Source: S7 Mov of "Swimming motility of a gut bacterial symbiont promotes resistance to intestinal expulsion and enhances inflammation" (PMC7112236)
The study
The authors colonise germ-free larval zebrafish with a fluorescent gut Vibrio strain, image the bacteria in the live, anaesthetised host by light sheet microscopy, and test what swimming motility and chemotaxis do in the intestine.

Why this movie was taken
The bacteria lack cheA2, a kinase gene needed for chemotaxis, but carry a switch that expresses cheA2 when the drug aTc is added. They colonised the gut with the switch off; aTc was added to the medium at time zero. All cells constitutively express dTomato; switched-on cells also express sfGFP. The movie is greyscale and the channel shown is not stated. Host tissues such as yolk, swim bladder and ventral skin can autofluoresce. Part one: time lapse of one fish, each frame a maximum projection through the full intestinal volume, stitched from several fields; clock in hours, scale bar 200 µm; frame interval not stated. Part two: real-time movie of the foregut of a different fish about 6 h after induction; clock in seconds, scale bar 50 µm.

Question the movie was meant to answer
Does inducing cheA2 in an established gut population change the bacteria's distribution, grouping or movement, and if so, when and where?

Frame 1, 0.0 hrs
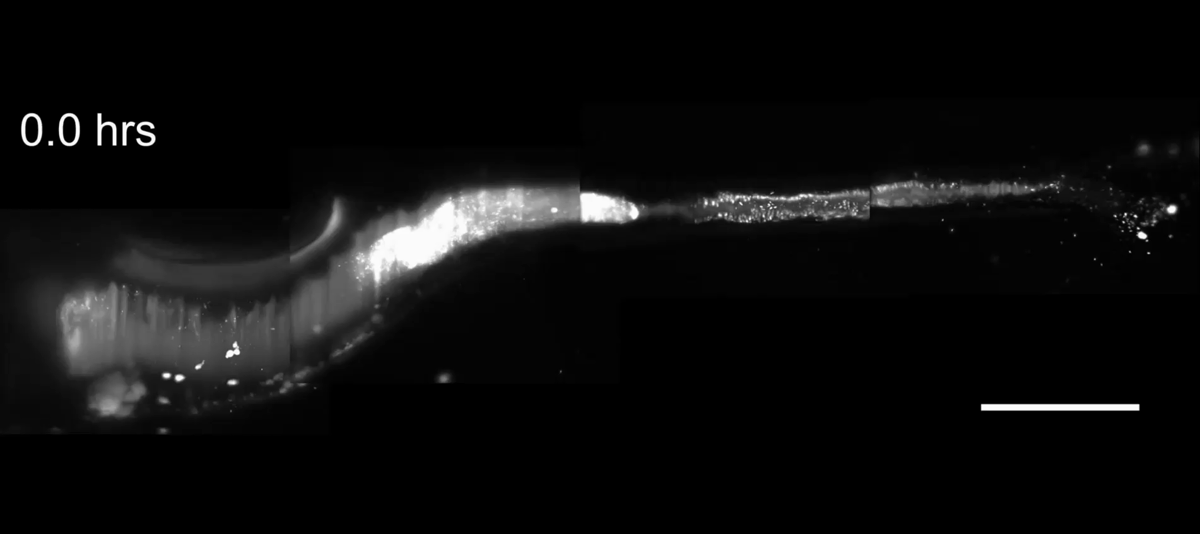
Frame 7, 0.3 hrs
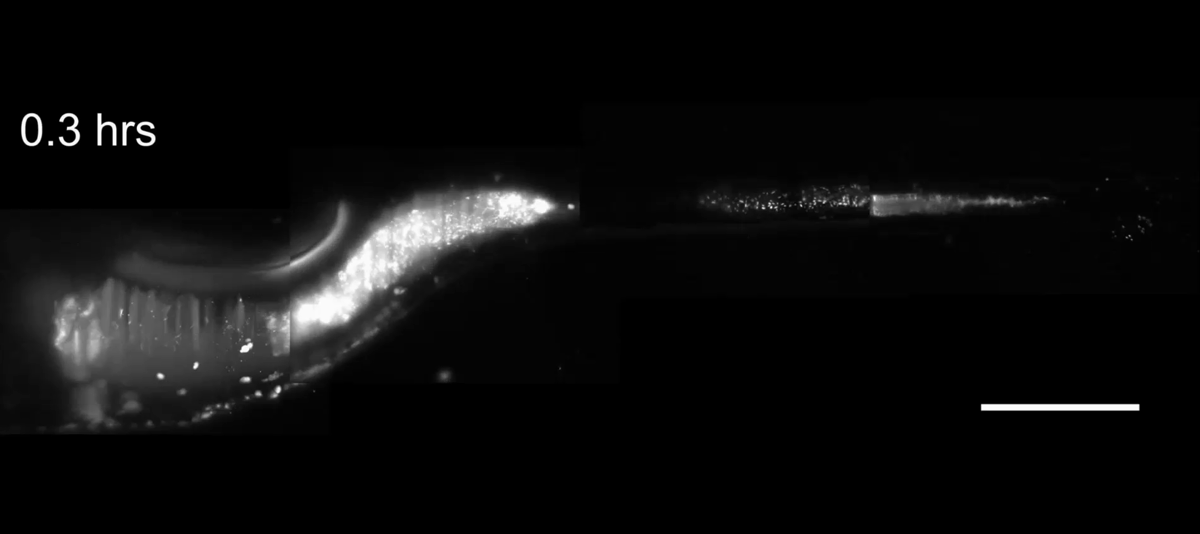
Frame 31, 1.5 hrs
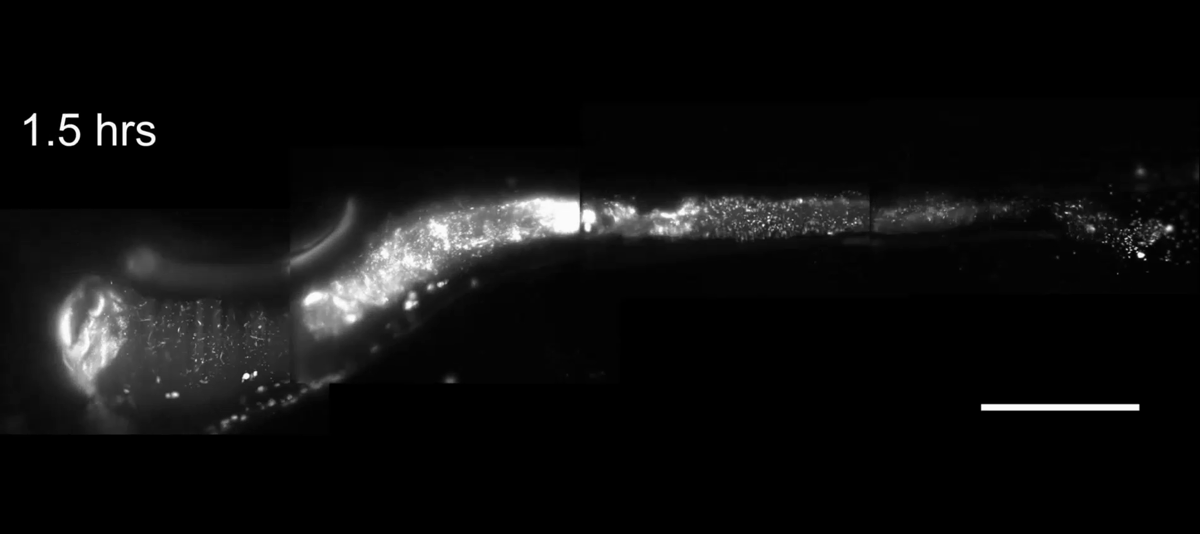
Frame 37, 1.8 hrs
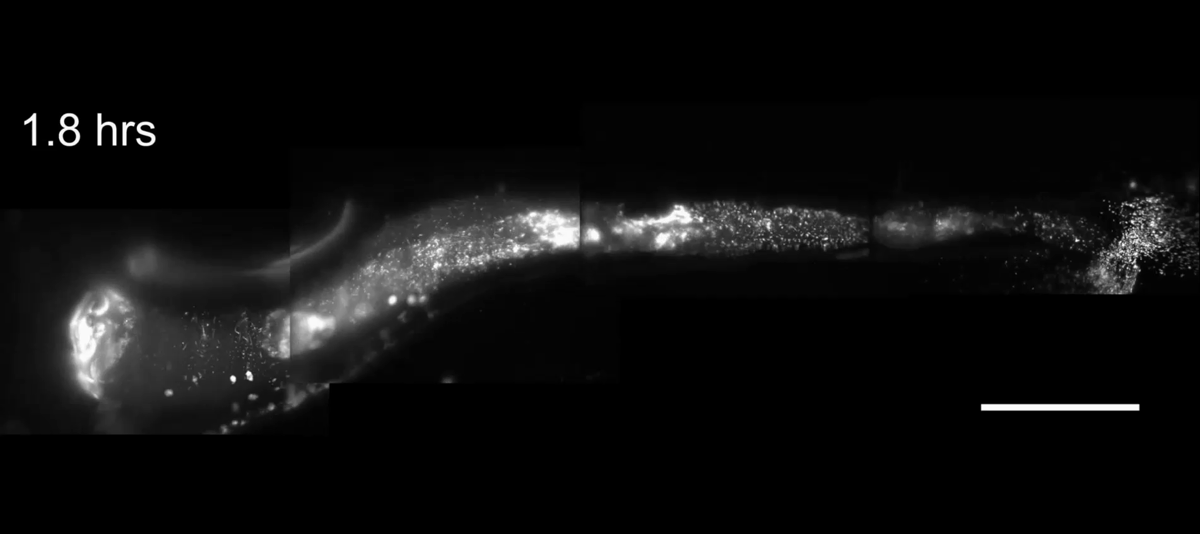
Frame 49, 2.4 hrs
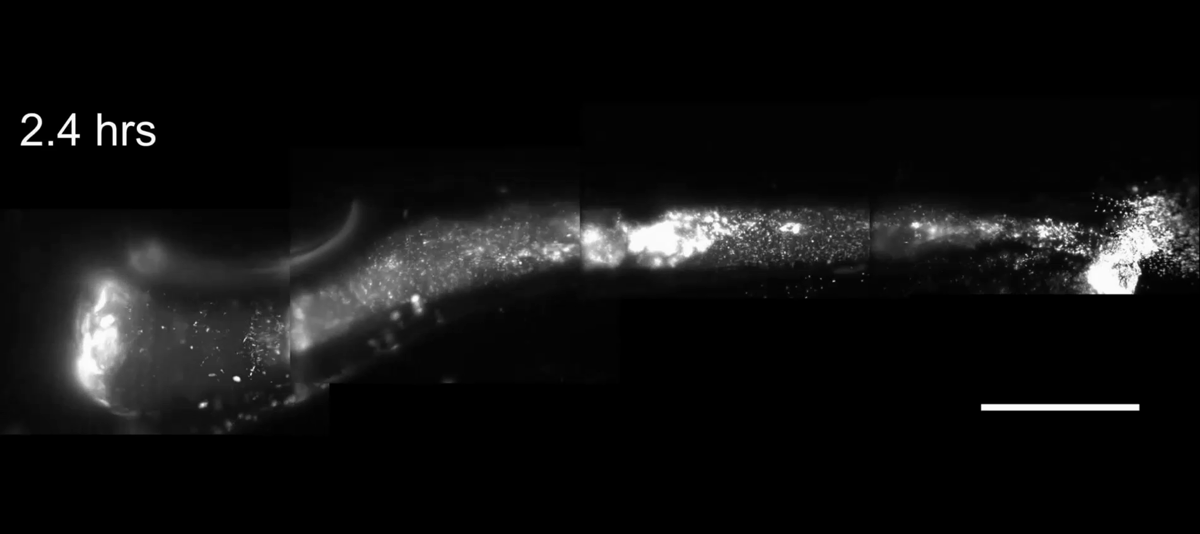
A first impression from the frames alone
The bulb-front mass starts before switch output is likely, then enlarges in a burst faster than growth. Seen: the folded front patch spreads and brightens from 0.3-0.6 h onward. Its saturated area rises from about 950 to 1,600 to 3,400 µm² between 2.4 and 3.0 h (earlier note measurements), then enlarges more slowly to about 10,000 µm² at 5.7 h. Inference: there may be two phases, an induction-independent start (growth, or altered swallowing or gut movement in the mounted fish) and a later recruitment phase timed with cheA2 expression. A thresholded, saturated area can exaggerate a burst.

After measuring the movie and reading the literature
Gut-front bacterial patch predates filming; "burst" is saturation
In the one fish filmed, a bright patch of bacteria at the very front of the gut, like a layer the authors often see in this mutant without any switch, brightens with a modest speed-up but no burst; the apparent spurt comes from display saturation, and the film clock probably starts 3 hours after the drug was added.

Three decisive tests cannot be run: unsaturated volumes, the switch reporter, and an uninduced fish of the same strain. The cause of the patch's growth is therefore untested, and everything below about it comes from one fish.

The patch is real. It is in frame 1 as a folded layer on the front wall, brightens within the next hour and ends saturated. The first reader's areas are reproducible.

A burst faster than growth is not supported. Between 2.4 and 3.0 h the bright area grows 4.2-fold at a cut-off of 250 grey levels, 2.5-fold at 240, and 1.4-fold at 200. Brightening the real 2.4 h image smoothly at 0.3-0.4 per hour and clipping it reproduces these values. The reported growth rate, 0.7-0.9 per hour, would give a larger jump: 7.9-fold and 3.9-fold at 0.8 per hour. Unsaturated pixels brighten at 0.16 and 0.30 per hour in the two intervals, while an injected burst of 1.5 per hour was recovered correctly.

One result goes against a perfectly smooth rise. Allowing one change of rate fits better than a constant rate (rms 0.051 against 0.066), rising from 0.05-0.13 to 0.27-0.31 per hour somewhere around 1.8-2.4 h. This overlaps a change in gut shape, stays below the growth rate, and is display brightness, not cell number.

The timing premise probably fails. Four of four Fig 5D panels look identical to movie frames at clock 0.0, 1.2, 4.2 and 5.7 h, yet are labelled 3, 4.2, 7.2 and 8.7 h post-induction. The sister movie starts at 3.0 hrs. I infer a 3 h clock offset. The S7 legend says otherwise, and I cannot prove which is wrong.

A front mass does not need the switch. The paper describes such a layer in the plain mutant, and one of one unswitched Δche fish has one that enlarges about fivefold from its minimum. That fish shows no jump above 1.38-fold in 0.6 h, though it was already saturated, so it does not reproduce the spurt.

The authors answered a reviewer on this point: the layer is discernible at 3 h, expands by 4.2 h, and later grows presumably partly by relocation from the midgut. The closest other paper opened, PMC4961409, reports wild-type Vibrio concentrated in the anterior bulb and near its wall.

What is left as new is small: the spurt is a saturation effect, brightening may accelerate modestly, and the movie clock disagrees with the figure by 3 h.

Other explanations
1) Two phases, with recruitment timed to cheA2. FOR: >=250 area jumps 4.2x; a one-break fit beats a single rate (rms 0.051 vs 0.066; 0.05-0.13 to 0.27-0.31/h); authors presume some relocation. AGAINST: the later rate is still below 0.7-0.9/h growth, so recruitment is not required; break time unresolved and overlaps a bulb shape change; with the 3 h offset both phases lie after induction. A true burst faster than growth: 4%. A milder recruitment-driven acceleration: about 25%, untested.
2) Local growth only. FOR: displayed rate below growth rate; S3 Δche mass enlarges at 0.23/h area rate without a switch; many Fig 3A Δche populations rise over hours. AGAINST: midgut aggregate disperses, and Fig 5C shows an anterior shift with induction, ON n=6, OFF n=6; 2D clipped display cannot count cells. About 30%.
3) Swallowing or gut movement repositions cells. FOR: midgut aggregate moves forward between 0.0 and 0.3 h; dip at 1.5-1.8 h coincides with a bulb shape change. AGAINST: no flow measured. About 10% as main cause.
4) Spontaneous switch-on tetR mutants. FOR: found in uninduced fish at 72 hpi. AGAINST: untested here; Δche without a switch forms the layer. About 5%.
5) Gain, focus or glare drift. FOR: display only; background and swim bladder rise after about 3.6 h. AGAINST: lumen and swim bladder dim to 2.1 h while the patch brightens. About 5% as main cause, but probably inflates late rates.

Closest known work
PMC7112236 (source, opened): same fish and patch; early presence, expansion and later growth are described in Fig 5D and the review response. Left as new: only the saturation check of the spurt, the modest display-brightness acceleration, and the 3 h movie-clock/figure mismatch. PMC4961409 (opened): wild-type Vibrio most abundant in the anterior bulb, excess near the wall, about 1 h doubling, a subpopulation aggregating in the anterior bulb; differs in strain and having no switch. PMC8514234 (not opened, abstract): gut aggregate size statistics, not this site or switch.

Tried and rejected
Threshold-independent burst at 2.4-3.0 h: not found; cut-offs 120-200 show log-slopes no higher than 0.9-2.4 h, and interval rates are 0.16 and 0.30/h. At cut-off 240 the 2.4-3.0 h slope was slightly higher (1.54 vs 1.34/h), and at 250 equal (2.40 vs 2.37). Single constant rate: rejected as best fit. Clipped model from 0.9 or 1.5 h at 0.5-0.8/h overshoots strongly; 0.3/h from 1.5 h also overshoots before 3 h. Adjacent glare as unsaturated proxy: rises about 18 to 38, too contaminated. Swim bladder and lumen as gain reference: usable only before about 3 h. S5 for reporter timing: green signal already in first frames, unsuitable. A check printed nothing and was repeated as; a check failed.

